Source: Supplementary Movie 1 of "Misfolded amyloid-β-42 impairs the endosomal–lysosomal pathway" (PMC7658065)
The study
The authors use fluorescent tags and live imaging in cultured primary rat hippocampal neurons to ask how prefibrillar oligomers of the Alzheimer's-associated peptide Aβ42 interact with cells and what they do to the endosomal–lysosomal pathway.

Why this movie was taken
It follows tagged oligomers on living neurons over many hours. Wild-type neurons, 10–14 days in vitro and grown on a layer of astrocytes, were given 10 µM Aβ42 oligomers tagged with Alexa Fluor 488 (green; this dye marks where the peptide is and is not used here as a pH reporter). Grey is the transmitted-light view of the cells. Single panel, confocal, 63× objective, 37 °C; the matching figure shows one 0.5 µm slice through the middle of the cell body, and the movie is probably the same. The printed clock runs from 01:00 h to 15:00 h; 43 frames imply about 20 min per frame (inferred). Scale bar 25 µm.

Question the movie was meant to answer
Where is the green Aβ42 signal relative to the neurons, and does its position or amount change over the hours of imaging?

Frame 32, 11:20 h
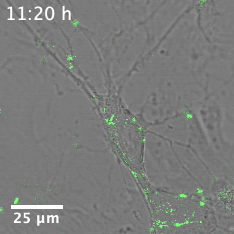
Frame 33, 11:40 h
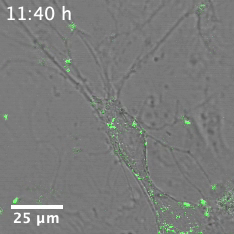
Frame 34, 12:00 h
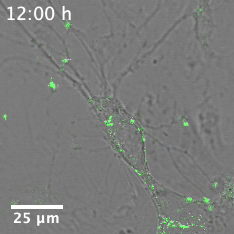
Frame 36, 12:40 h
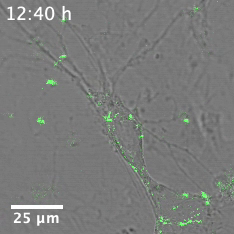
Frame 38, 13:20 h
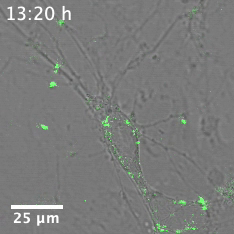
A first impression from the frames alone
Late aggregates line up into a brightening column and an arc along what may be one unseen edge. Seen: two clumps appear on a middle dendrite at about 11:00 h and a separate aggregate appears near them at 12:00 h. Puncta then fill the gap to make a column by 14:40 h, which brightens again at 15:00 h. A nearby patch becomes an arc curving toward it with a speck between them. The soma does not brighten in parallel, so a uniform exposure change is unlikely. Inference: random settling should not give a continuous curved line, so peptide may be collecting along a thin glial edge or matrix fibre, or pre-existing clumps may be seeding further aggregation.

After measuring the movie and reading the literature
Late amyloid streak and patch beside one neuron
In the last four hours of this movie, clumps of tagged amyloid peptide that appear ready-made in the picture fill in to form a streak and a curved patch beside one neuron, over an area that looks empty but holds faint structures; whether they are caught there, taken up by glia, growing, or just coming into focus cannot be told from one optical slice.

This is one event in one field, and the tests that would settle its cause cannot be run: there is no z-stack, glial marker, amyloid dye or cell-free well, and the only other movie is too short and uses another dye.

What is seen is sound. Ten hours after tagged Abeta42 oligomers were added, the open area left of this neuron holds almost no bright peptide. By 15 h it holds a streak about 14 um long, crossing the lower upper-left dendrite, and a curved patch below it. Signal in the streak rises 64% over the last hour while the cell body falls 8% and an isolated clump hardly changes, so exposure is not the cause. The gap between the streak's two parts closes completely by 14:40 h.

The pieces do not build up from nothing: 4 of 4 appear within one 20-minute step at near full size. That fits clumps arriving, but also clumps entering the optical slice. Signs of gathering are weaker than they first look. The upper piece shifts, but partly because its lower end fills in, and its top edge moves only about 3 um in a poorly registered local frame. A neighbouring clump vanishes as the patch gains a similar amount, yet the patch alone swings nearly as much.

The area is not truly empty. Before any peptide is there, its faint transmitted-light pattern matches between successive frames in 6 of 6 pairs (0.40-0.64, against at most 0.26 in mismatched controls) and includes curved lines. Since the cultures grow on astrocytes, a thin glial surface is plausible. I could not show one edge joining streak and patch.

My best reading is capture of ready-made clumps on thin cell surface, at 42%. Movement into the slice is close behind at 30%: nearby dendrites stay equally sharp, but a local sheet could still rise. Glial uptake is possible. Seeded growth is less likely but not excluded: 0 of 2 older clumps grew, though one merely stayed level in these hours, and the lower piece grew without a visible arrival.

The paper prints the streak and patch at 15 h in Fig. 2a without remark. Its 24 h image in Fig. 3a also has uncommented green patches off the cell body. Gathering of Abeta42 around living cells is known, most closely in PMC8685982; only the local shape and timing remain new. This is a real observation of modest interest with its mechanism open.

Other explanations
1. Material or a flexible cell sheet moving into the slice, about 30%. For: all three pieces rise together after frame 39, one-step appearance is also what entry into focus would give, and the patch dims then sharpens (896 to 7683). Against: autofocus in Methods; soma and right clump level; green-masked sharpness of the nearby dendrites is steady, 3.55-3.87 from frame 34 on. None excludes a local sheet.
2. Uptake into a glial cell, about 15%. For: at frames 40-42 the patch is a cloud of small puncta within a faint outline. Fig. 3a shows comparable green patches outside the cell body at 24 h, with little Lysotracker overlap by eye, which is mild evidence against an acidic compartment. No glial nucleus or body identified.
3. Seeded growth on existing clumps, about 10%. For: bright area rises over 80-100 min, including the lower piece with no visible arrival. Against: 0 of 2 older isolated clumps grew. One fades (3129-4218 at frames 10-20, undetected at frames 41-43). The other drops early (about 3100 to 1478 by frame 27) but is then level (1601 to 1706, frames 31-43), so it did not shrink in the same hours.
4. Chance settling or image artefact, about 3%. Frame differences 5-6.5 throughout; no splice or repeat.

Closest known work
Nearest: PMC8685982 (opened), time-lapse of quantum-dot-tagged Abeta42 collecting around living endothelial cells from about 1 h, saturating near 10 h. Same: extracellular peptide gathering at living cells over hours. Differs: peptide plus probe rather than oligomers, another cell type, dense coating. What is left as new: only the local line-and-patch shape and its late timing beside one neuron.
PMC5875007 (opened): astrocytes in neuron co-culture take up fluorescent Abeta42 protofibrils over 24 h of time-lapse; intracellular inclusions, no streak.
PMC8173980 (opened): astrocytes and microglia exchange aggregates through nanotubes and membrane contact; passages read are mainly alpha-synuclein.
PMC2794548 (opened): real-time coaggregation in vitro and microglial uptake.
PMC13622171 (abstract only): Abeta42 aggregates around neuron bodies and neurites.

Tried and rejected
Uniform exposure change: rejected. Spliced or repeated frames: none seen. Loss of local focus on the dendrites: none measured, but a local sheet moving in z remains open. Sliding of the upper piece by 7 um, claimed in my first draft: narrowed to about 3 um and suggestive only, because fill-in shifts the centroid and local registration is poor. Merger at frames 40-41: downgraded, the patch swings almost as much alone. 'Older clumps shrink over the same hours': corrected, 1 of 2 does. One continuous edge: not demonstrated. Repeat in movie 2: not testable.

